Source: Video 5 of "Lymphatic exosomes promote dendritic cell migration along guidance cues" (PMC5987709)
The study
The authors collect vesicle fractions released by cultured human lymphatic endothelial cells, resting or treated with the inflammatory cytokine TNFα, and test whether they affect the migration of human dendritic cells.

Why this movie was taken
It is one of a pair (Videos 4 and 5) showing the 3D collagen migration assay with or without a gradient of the chemokine CCL19. The paper does not say which of the two has CCL19, whether vesicles were added here, or on which side the gradient source lies. Mature human monocyte-derived dendritic cells are embedded in a bovine collagen I gel in a chamber; test solution is added to form a soluble gradient. No fluorescent label is described for this assay: it was imaged in brightfield with a 4x objective, every 60 s for 6 h at 37°C. The frames show bright objects on black, apparently processed. Single panel, 51 frames; the interval between movie frames is not stated. The white scale bar has no printed length.

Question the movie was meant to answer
How do the dendritic cells move in the collagen gel under this condition, and does their movement have a preferred direction?

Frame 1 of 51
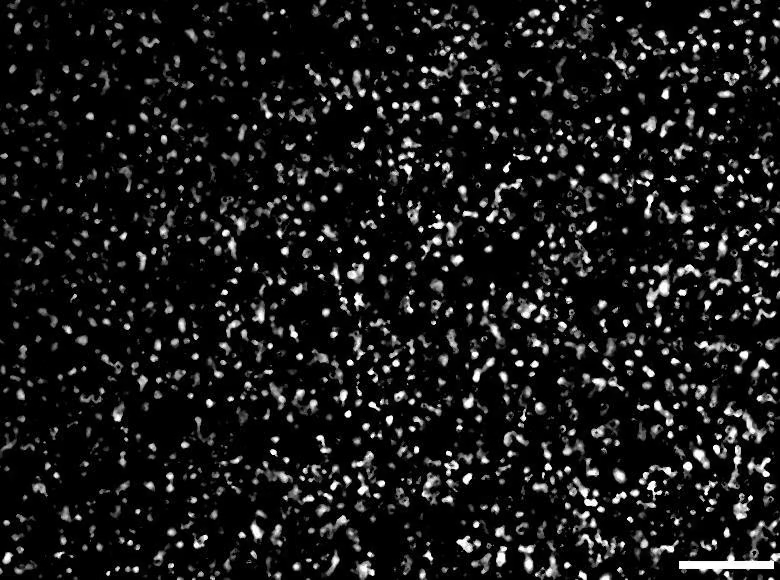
Mature human dendritic cells sit suspended in a fibrillar collagen I gel, a stand-in for the dermal interstitium they cross to reach lymphatic vessels. In other work, human monocyte-derived dendritic cells move through porous fibrillar collagen in an amoeboid way: contractility driven by ROCK and myosin squeezes the cell through pores, and integrin adhesion is largely dispensable, although in denser gels they can switch to a slower, protease-dependent mode (PMC5936769). Maturation raises CCR7, the receptor for CCL19. Such cells move directionally up a CCL19 gradient (PMC8033042); without a gradient they can still crawl, but with no shared heading. The companion Video 4 carries a wedge labelled CCL19 and this movie carries none, so this is most likely the no-gradient member of the pair, and random migration is the expectation to test.

At the start, more than a thousand cells are scattered through the whole field, with no front or depleted zone to suggest that the population has already shifted. Most are compact, while roughly three in ten are elongated or bent, so some have probably already polarised in the gel; some longer shapes may simply be neighbours touching or overlapping in depth. The long shapes point in many directions, with only a weak common axis that could reflect optics or fibre alignment. Cells look dimmer and somewhat sparser toward one side, but uneven illumination or processing explains most of this, so it is not evidence of a gradient. Motility itself cannot be judged from one frame.

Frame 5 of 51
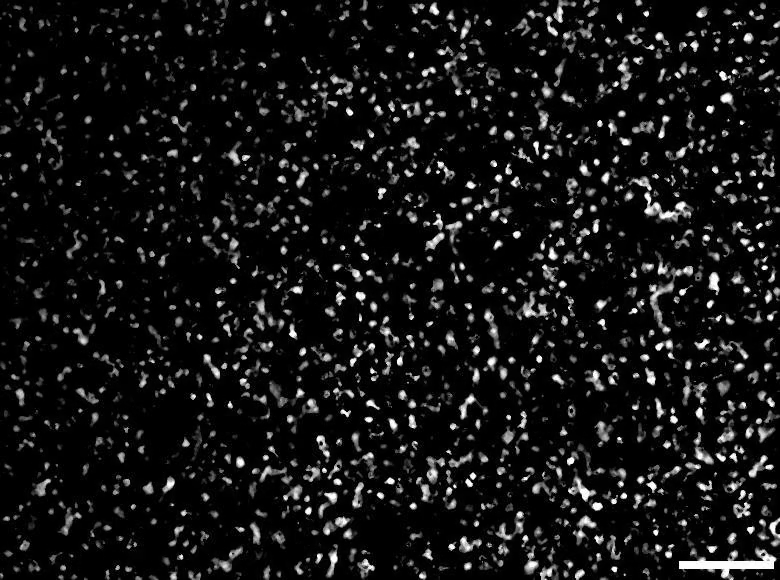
The dendritic cells are already motile, and they move individually rather than as a sheet. Across these frames, many change shape and position relative to their neighbours, breaking up local groupings and forming new ones. A minority of rounded cells (nearly one in five of those that can be followed) and a few dim clumps stay almost exactly in place, so gel drift cannot explain the rearrangement. The static cells may be unpolarised, trapped in tight collagen or dying. The movers are probably repeatedly extending a front and contracting the rear, though protrusions are not resolved at this magnification.

In the denser side of the gel, a cluster becomes a long, bent strand. It far exceeds the size of a typical cell here, so it is probably several cells touching or overlapping in depth, perhaps along a shared path of low resistance.

The cells that move by more than about half a body length scatter in all directions, with a slight excess to one side that is about as small as the slight shift of the whole gel. Neither side has clearly emptied or filled. The cells under CCL19 in Video 4 have no bias toward the source at this stage either, so these early frames alone could not reveal a chemotactic response.

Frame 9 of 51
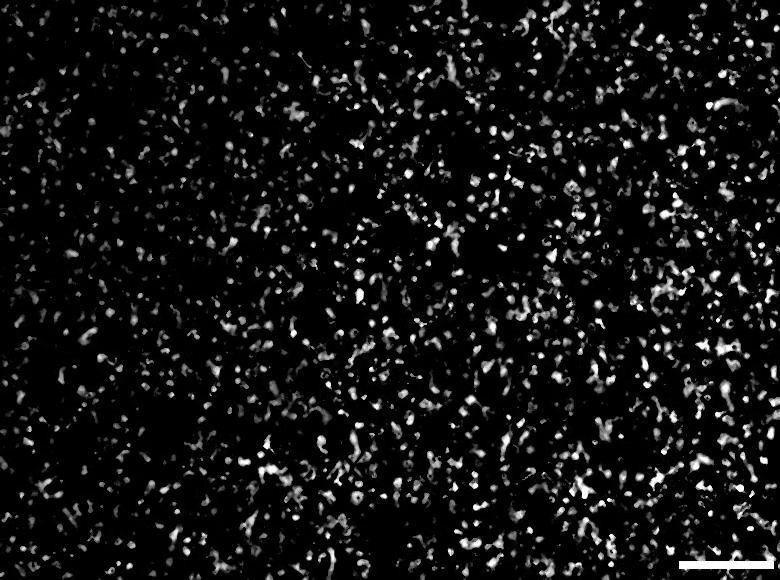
The dendritic cells keep crawling as individuals, and their contacts prove short-lived. The long bent strand breaks up within a frame or two, leaving a looser, branched group in roughly the same place. A bright arc of cells nearby also loosens, leaving mostly separate bodies by now. This supports the earlier reading of several touching or overlapping cells rather than one giant cell. Weak adhesion would let amoeboid cells meet and part this way, although cells passing at different depths would look similar.

Some rounded cells stay almost fixed while neighbours rearrange around them, so motility differs from cell to cell within the same gel. A dim clump also stays put but develops arm-like extensions, so some cells there are probably changing shape without advancing, or others are passing over it.

No region is steadily emptying or filling, and the cells that can be followed head about equally in opposite directions along both axes of the gel. In Video 4, by contrast, about two-thirds of the moving cells already head toward the CCL19 side over the same frames. Movement is clear here, and a common heading is absent.

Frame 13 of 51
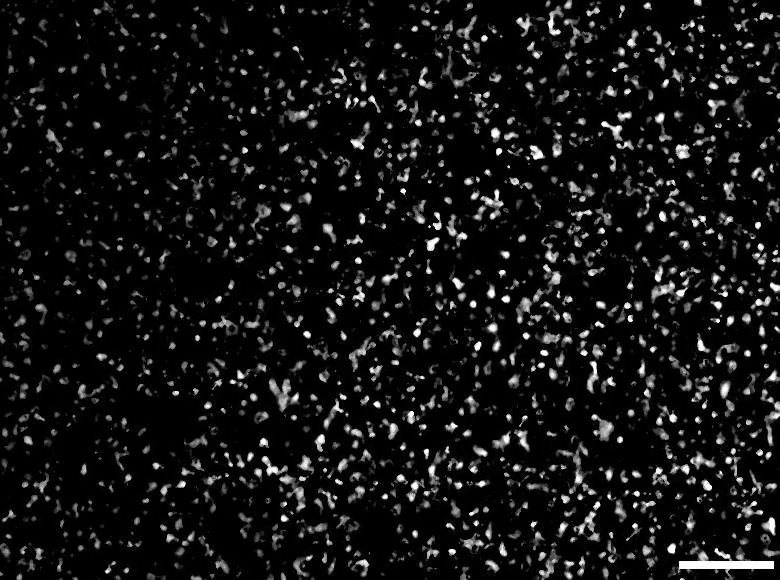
The dendritic cells keep exploring the gel, with groups assembling and dispersing and no sign that the population is shifting together. In the denser region, one bright branched group breaks up within about two frames. Another tightens into a branched shape, then loosens and dims, probably as cells part or change depth. A hooked form nearby straightens into a strand and then shortens, which fits one cell stretching and pulling in its rear, or two cells separating.

The dim clump has still not moved: its arms disappear, leaving it compact, and a new projection then appears. Repeated protrusion without advance, or neighbours brushing past, would both explain this.

If the 51 frames span the full 6 h, each step is about 7 min. Most cells that can be followed advance by only about a quarter of a body width per frame, and by about half a body over these four steps, so many cells can be followed from one frame to the next; the fastest ones may still be lost. The overall distribution is unchanged and headings stay scattered, with only a slight excess in the opposite direction to that of the first frames, matching a small back-and-forth shift of the gel rather than chemotaxis.

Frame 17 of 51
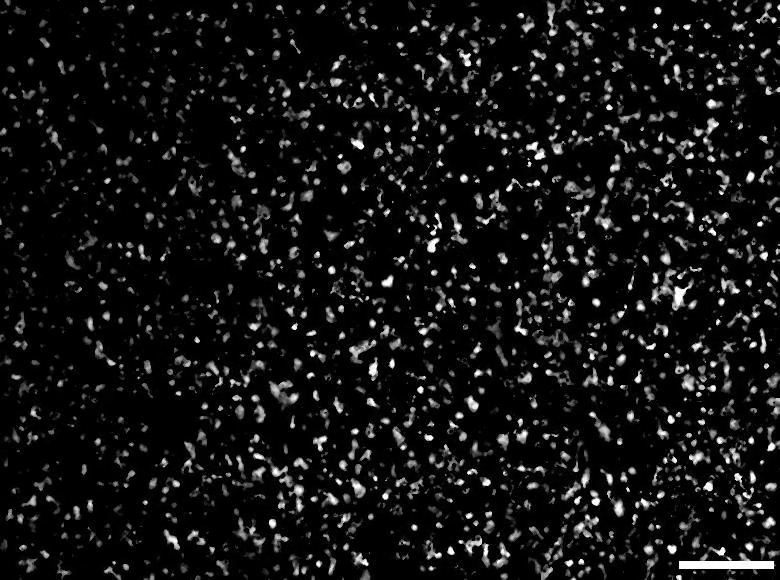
The dendritic cells continue to move individually, and local crowding forms and clears without any net shift of the population. In the denser part of the gel, a small bright spot within a loose group grows over four frames into a bright body with several arms. It barely changes position, while dimmer neighbours rearrange around it. It is probably one cell probing several pores without committing to a single front, or cells accumulating at one spot; overlap in depth could look the same.

The dim clump also stays near its original site, but goes from a compact body with an arm to a slanted, elongated one. This supports repeated reshaping without advance. Nearby, a thin, beaded line becomes clearer, possibly a stretched cell or small cells lined up along one collagen path.

Other long cells still lie at varied angles, and neither side is filling or emptying. Motility persists, but these frames show no obvious preferred direction.

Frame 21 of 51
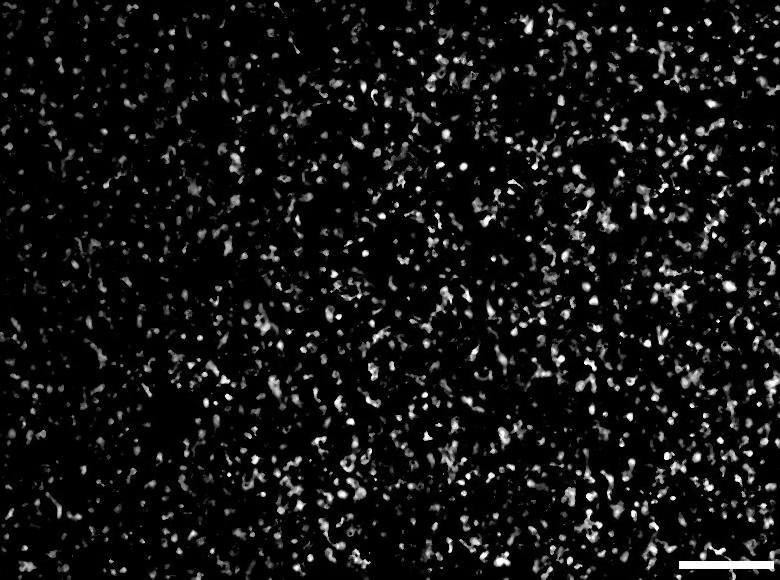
The dendritic cells keep moving individually through the collagen, and even conspicuous gatherings disperse within a few frames. The bright, many-armed body in the denser part of the gel keeps its arms for about two frames, then shrinks and fades into a loose group at the same site. This favours cells accumulating or overlapping and then parting over one large probing cell, though a cell leaving focus could look similar.

Nearby, a body extends a long process, becomes a curved strand and is shorter by the last frame, consistent with front extension followed by rear contraction, or with two cells separating. The dim clump breaks into a thinner, irregular slanted form and becomes smaller and dimmer, still at its original site, as expected if cells are leaving it or sinking out of focus. The beaded line is no longer distinct, so it was probably a transient alignment of cells.

A few thin, tailed forms barely move, showing that an elongated shape alone does not mean migration. Cell density is not visibly redistributing, and no common heading emerges.

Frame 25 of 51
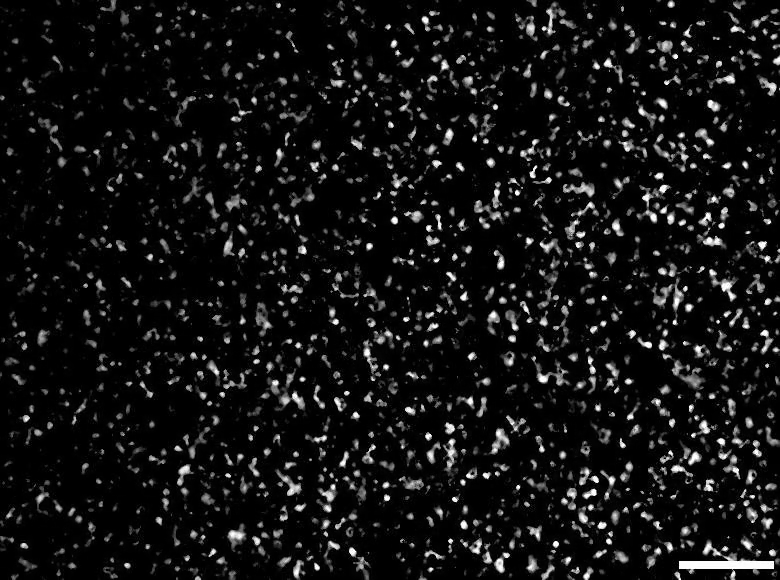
The dendritic cells keep remodelling and trading contacts as they crawl, with no shared heading nearly halfway through the movie. In the denser region, a bright group opens into a branched, arch-like form within two frames, then resolves into a dim, loose body beside a thin, straight strand. The strand is probably a cell stretching through a narrow pore as its neighbours part, though two cells aligned in depth would look alike. Nearby, a star-shaped clump breaks up over about three frames, while another dim clump stays in place and grows slanted arms. A thin, tailed form elsewhere has hardly moved, so the gel itself is stable.

An unchanged density does not by itself rule out a drift, because cells from beyond the view could replace those that leave. The movement of individual cells is the better test: those that advance by more than about half a body head almost evenly in all directions, whereas over the same frames nearly four in five moving cells in Video 4 head toward the CCL19 side. Cells here have the machinery to crawl but show no sign of steering together.

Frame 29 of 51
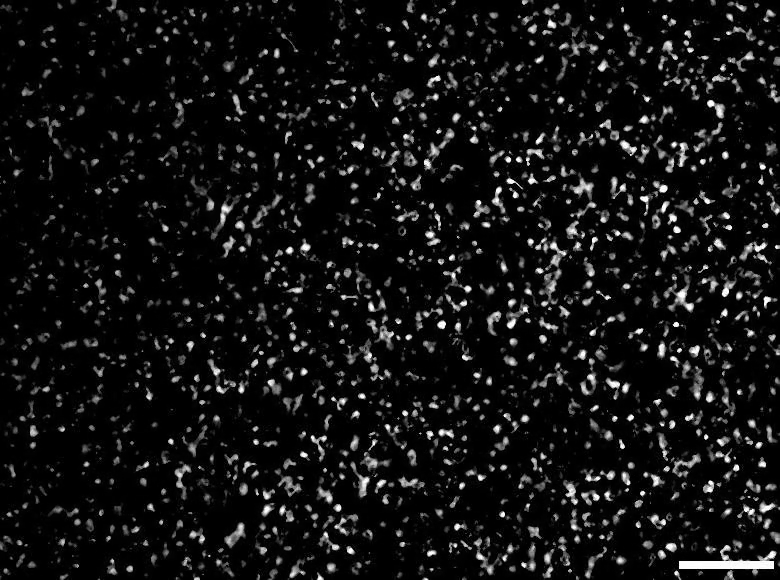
The dendritic cells keep gathering at some sites and leaving them, and a few groupings outlast the individual cell arrangements within them. In the denser region, the loose body and thin strand merge into a branched group, open into a looser cluster, then draw into a compact star at nearly the same site. Nearby, a flat body turns star-shaped without moving away, and a dim, column-like group persists while its outline changes. Such sites may be pockets or paths in the collagen that cells repeatedly enter, or slow cells with others passing over them. Elsewhere, a chain links up and breaks apart within about two frames, so not all contacts last.

In the sparser region, several slanted, elongated forms now lie roughly parallel. This alignment is local and could reflect collagen fibres as easily as a CCL19 cue. About one in five of the cells that can be followed hardly moves, again showing that the gel is stable. No field-wide heading is apparent.

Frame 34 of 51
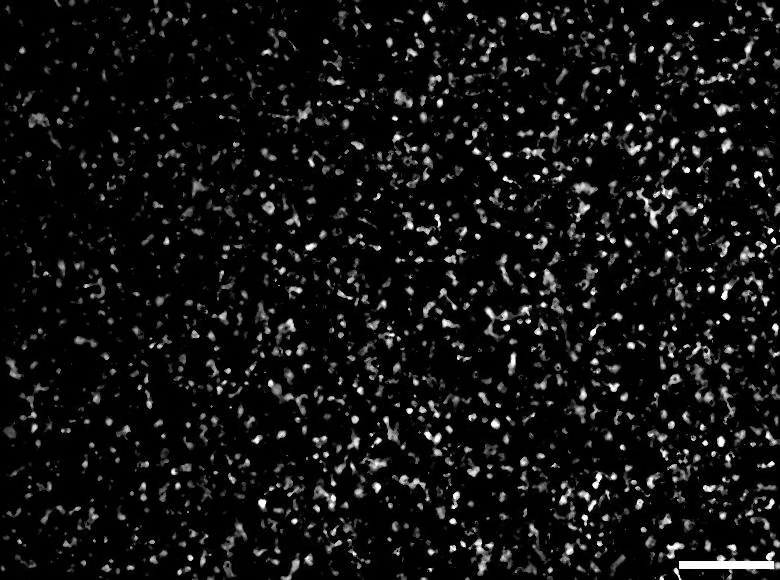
The dendritic cells keep crawling and regrouping individually, and their local alignments prove as brief as their contacts. The roughly parallel, slanted forms in the sparser region disperse within about two to three frames, so that alignment now looks like a chance or short-lived arrangement, giving little support to either a lasting fibre track or a CCL19 cue.

In the denser region, the compact star stretches into a slanted body, then dims and breaks up. A hooked body nearby joins others in a chain, which then thins. Meanwhile a new bright cluster assembles from smaller bodies over about two frames and becomes a branched strand, probably several cells meeting in adjoining pores, though overlap in depth would look similar.

The flat body barely moves, and the column-like group loosens but leaves remnants at its site, consistent with slow cells or pockets that others visit. Motility has not obviously waned, and no shared heading is apparent by eye.

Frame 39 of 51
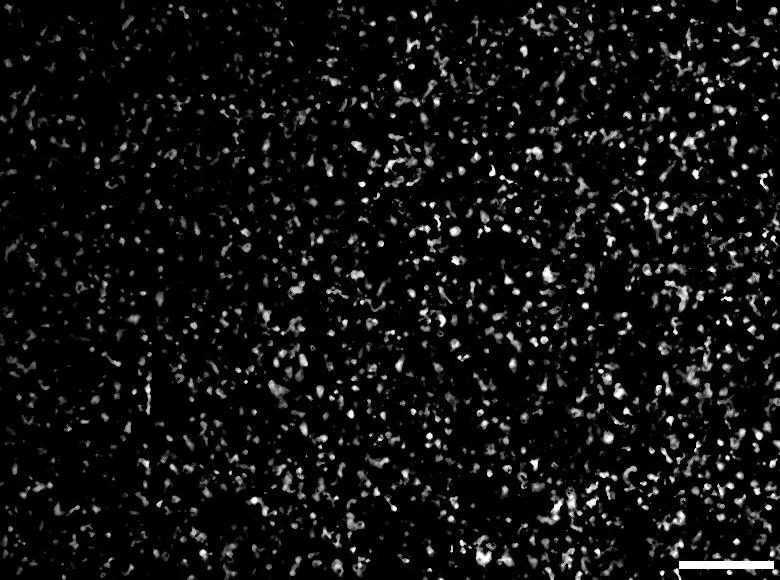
The dendritic cells still crawl and regroup individually, but some occupied sites now last longer than most contacts. In the denser region, the branched strand leaves the same site filled throughout: it becomes slanted, shortens to a compact body, forks into a Y and ends as a long, thin strand. Either a few slow cells are repeatedly extending and retracting there, or others keep passing through one collagen pocket; persistence alone cannot separate these. A nearby branched chain instead breaks up within two to three frames. Another group gathers over a couple of frames and remains, changing outline.

One dim body brightens and rounds up without moving, probably by contracting or shifting in depth. The thin rod in the sparser region lengthens in place, so it is not wholly inert, though other cells could be lining up with it.

Shape change without advance thus remains common beside active movers. Motility has not clearly slowed, and no common heading is apparent by eye.

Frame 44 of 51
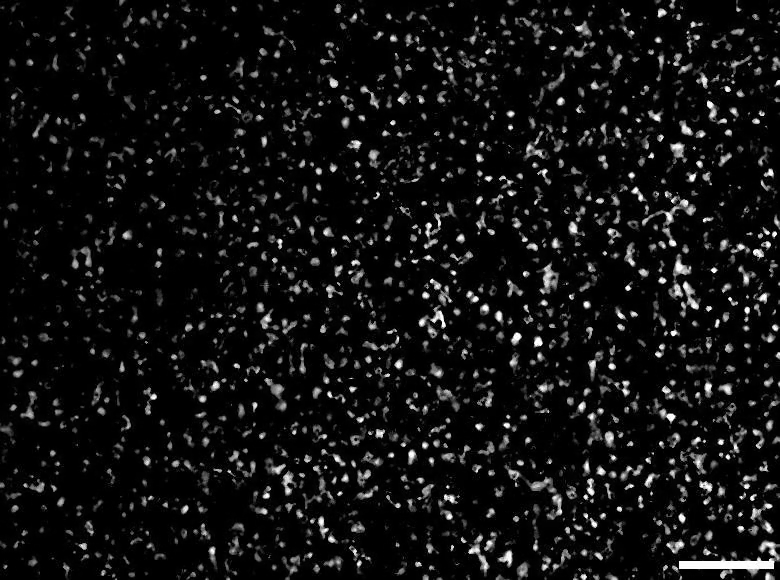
The dendritic cells still crawl and regroup individually, and sites that stay occupied keep changing shape. In the denser region, the hooked group closes into a ring-like form within about a frame, then opens into a slanted strand at the same site. A bright body nearby stays put but becomes broader and dimmer, as expected if cells there spread, part or shift in depth. By contrast, a neighbouring group brightens briefly and is largely dispersed by the last frame. The long thin strand becomes a bent chain and shortens, and beside it a separate cluster draws out over the last two frames into a large branched strand with a long arm. Cells are probably meeting and parting along adjoining pores.

In the sparser region, the thin rod shortens and then breaks into small spots within about three frames. It was therefore probably a slow cell or a temporary line of cells.

Motility persists late in the movie. Elongated cells still lie at varied angles, and the cells that move remain widely scattered in heading.

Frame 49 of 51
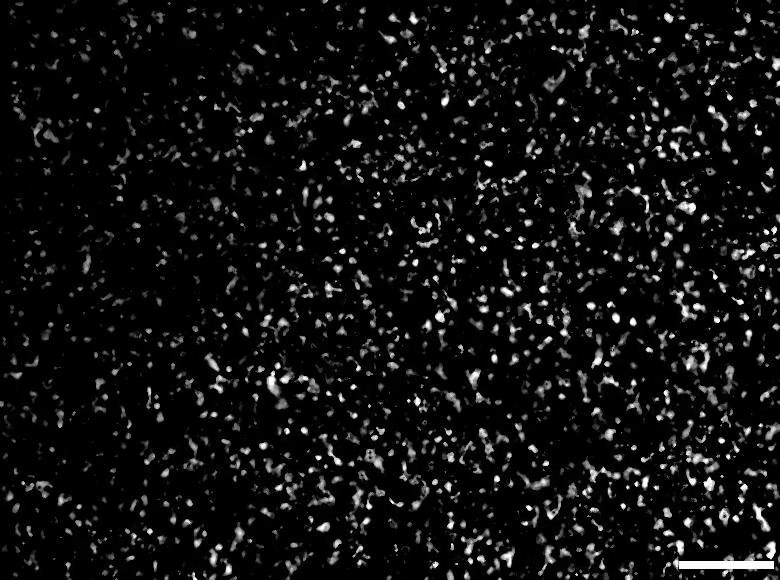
The dendritic cells are still motile near the end of the movie, and even their longer-lived gatherings turn out to be temporary. In the denser region, the broad body that had stayed put breaks up into small separate cells by the last frame, which favours several cells lingering together, or overlapping in depth, over one large immobile cell. The slanted strand near it splits and shrinks to a smaller remnant at the same site. Above it, a branched group loses its long arm and draws into a compact, bright body over about four frames, as expected if protrusions retract or cells leave, while a thin arc forms beside it and becomes a hook. Two elongated bodies briefly lie side by side, then separate or shorten, and a new ring-like group appears nearby.

Cells thus still have the machinery to reshape and move, and those that can be followed advance as far per frame as they did at the start. Their headings remain close to evenly spread, while in Video 4 about seven in ten moving cells still head toward the CCL19 side at this stage, so any steering here is far weaker than under a gradient.

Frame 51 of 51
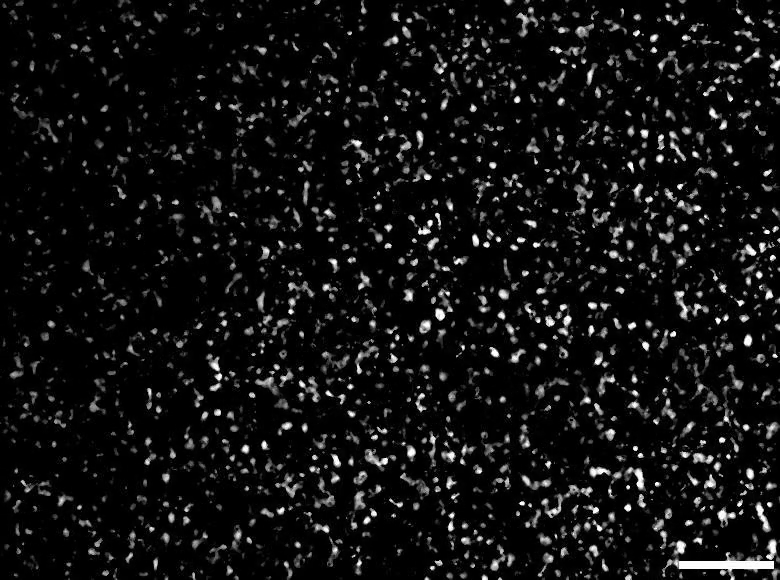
The dendritic cells are still crawling and regrouping individually in the last frames, so motility lasts to the end of the movie. In the denser region, a broken chain links into a long, wavy line within one frame, then parts into two brighter bodies, probably cells meeting in adjoining pores and drawing apart or contracting. The recent ring-like group opens into an arch and then dim strands, while the nearby hook breaks up. The compact bright body dims into a loose group at its site, which suggests cells spreading, leaving or shifting in depth. Rounded cells that hardly move remain among the movers, so slow and fast cells still share the same gel.

Across the movie, the cells show sustained, heterogeneous motility with mostly brief contacts and no common heading. Those that can be followed throughout end up displaced in all directions, about half to either side along each axis of the gel. In Video 4, about four in five end up nearer the side labelled CCL19. Cells here therefore wander rather than chemotax, as expected of CCR7-bearing cells given no gradient to read, although a very weak bias or one confined to the fastest, untrackable cells would escape notice.

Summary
Mature dendritic cells crawl through a collagen I gel as individuals. In other work, such cells move amoeboidly through porous fibrillar collagen, with ROCK- and myosin-driven contraction and little need for integrins (PMC5936769), so cells can part easily. Here, most cells are compact and about three in ten elongated at frame 1. By frame 5 many have changed shape and place, while some rounded cells stay fixed, so gel drift cannot explain the motion. Throughout, conspicuous groups form, branch and break up, often within one to three frames, although some sites stay occupied much longer. Brief alignment in the sparser region (frame 29) is gone by frame 34. Trackable cells move about half a body length in five frames, early and late alike, and reshaping continues to frame 51 without arrest. If the movie spans the full 6 h, frames 13, 25 and 39 fall near 1.4, 2.9 and 4.6 h, and many of these groups last roughly 7–20 min. Protrusions, nuclei and collagen fibres are not resolved, so the mechanism is inferred.

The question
The cells move persistently, individually and unevenly, and their movement has no preferred direction that can be detected. Cells followed through the whole movie end about half to either side along both axes of the gel (161 cells). Small excess headings in single intervals reverse sign and are of the size and direction expected from a slight shift of the gel. Measured in the same way, Video 4, which carries a printed CCL19 wedge, behaves differently: there is no bias toward the source in frames 1–5, but from then on about two-thirds to four-fifths of moving cells head toward the wide, CCL19-labelled end, and about 80% of cells followed throughout end up nearer it. This movie carries no wedge, so it is most likely the no-CCL19 member of the pair; whether vesicles were added remains unknown. That fits other work, in which dendritic cells in collagen move at random away from a CCR7-ligand gradient and directionally within it (PMC6474329). CCL19 appears to steer the cells rather than being needed to start them moving. Elongated cells show a weak common axis, but movement does not follow it. The field dims by about a quarter, more on the dimmer side, while cell counts hardly change, so the dimming is mostly an imaging effect. The fastest cells cannot be linked between frames, so a very weak bias, or one confined to them, is not excluded.

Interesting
1. Some sites remain occupied while their outlines change, such as the dim clump that persists near one place, shrinking by frames 21–25, with a more compact body there at 39 and 51. They could be collagen pockets that cells revisit, or slow cells probing without advancing. I am fairly sure of the persistence, but not of the cause. Sparse nuclear labelling with collagen reflection imaging in 3D would separate these.

2. Fast and nearly static cells share the same gel throughout: over any five frames about a fifth of trackable cells hardly move while about a tenth travel more than a body length. The static ones could be less mature, trapped or dying. I am confident of the difference, but not of its source. Tracking with a viability dye and a CCR7 or maturation marker, plus gels of different pore size, would test this.

3. Cells in this movie move from the first frames, whereas in Video 4 they start slower and gain speed as their bias toward CCL19 develops. A gradient still forming would explain the late bias, but the different starting speeds could come from the gel, the donor or the cell density; my confidence in a CCL19 cause for the speed is low. Repeats with a tracer for the gradient and matched density would test it.

4. Cells form chains and branched groups that soon break up. They may follow shared low-resistance paths or attract one another, but chance overlap in depth is a strong alternative; my confidence is low. Confocal tracking of differently labelled cells, compared with randomised positions and lower density, would show whether contacts exceed chance.

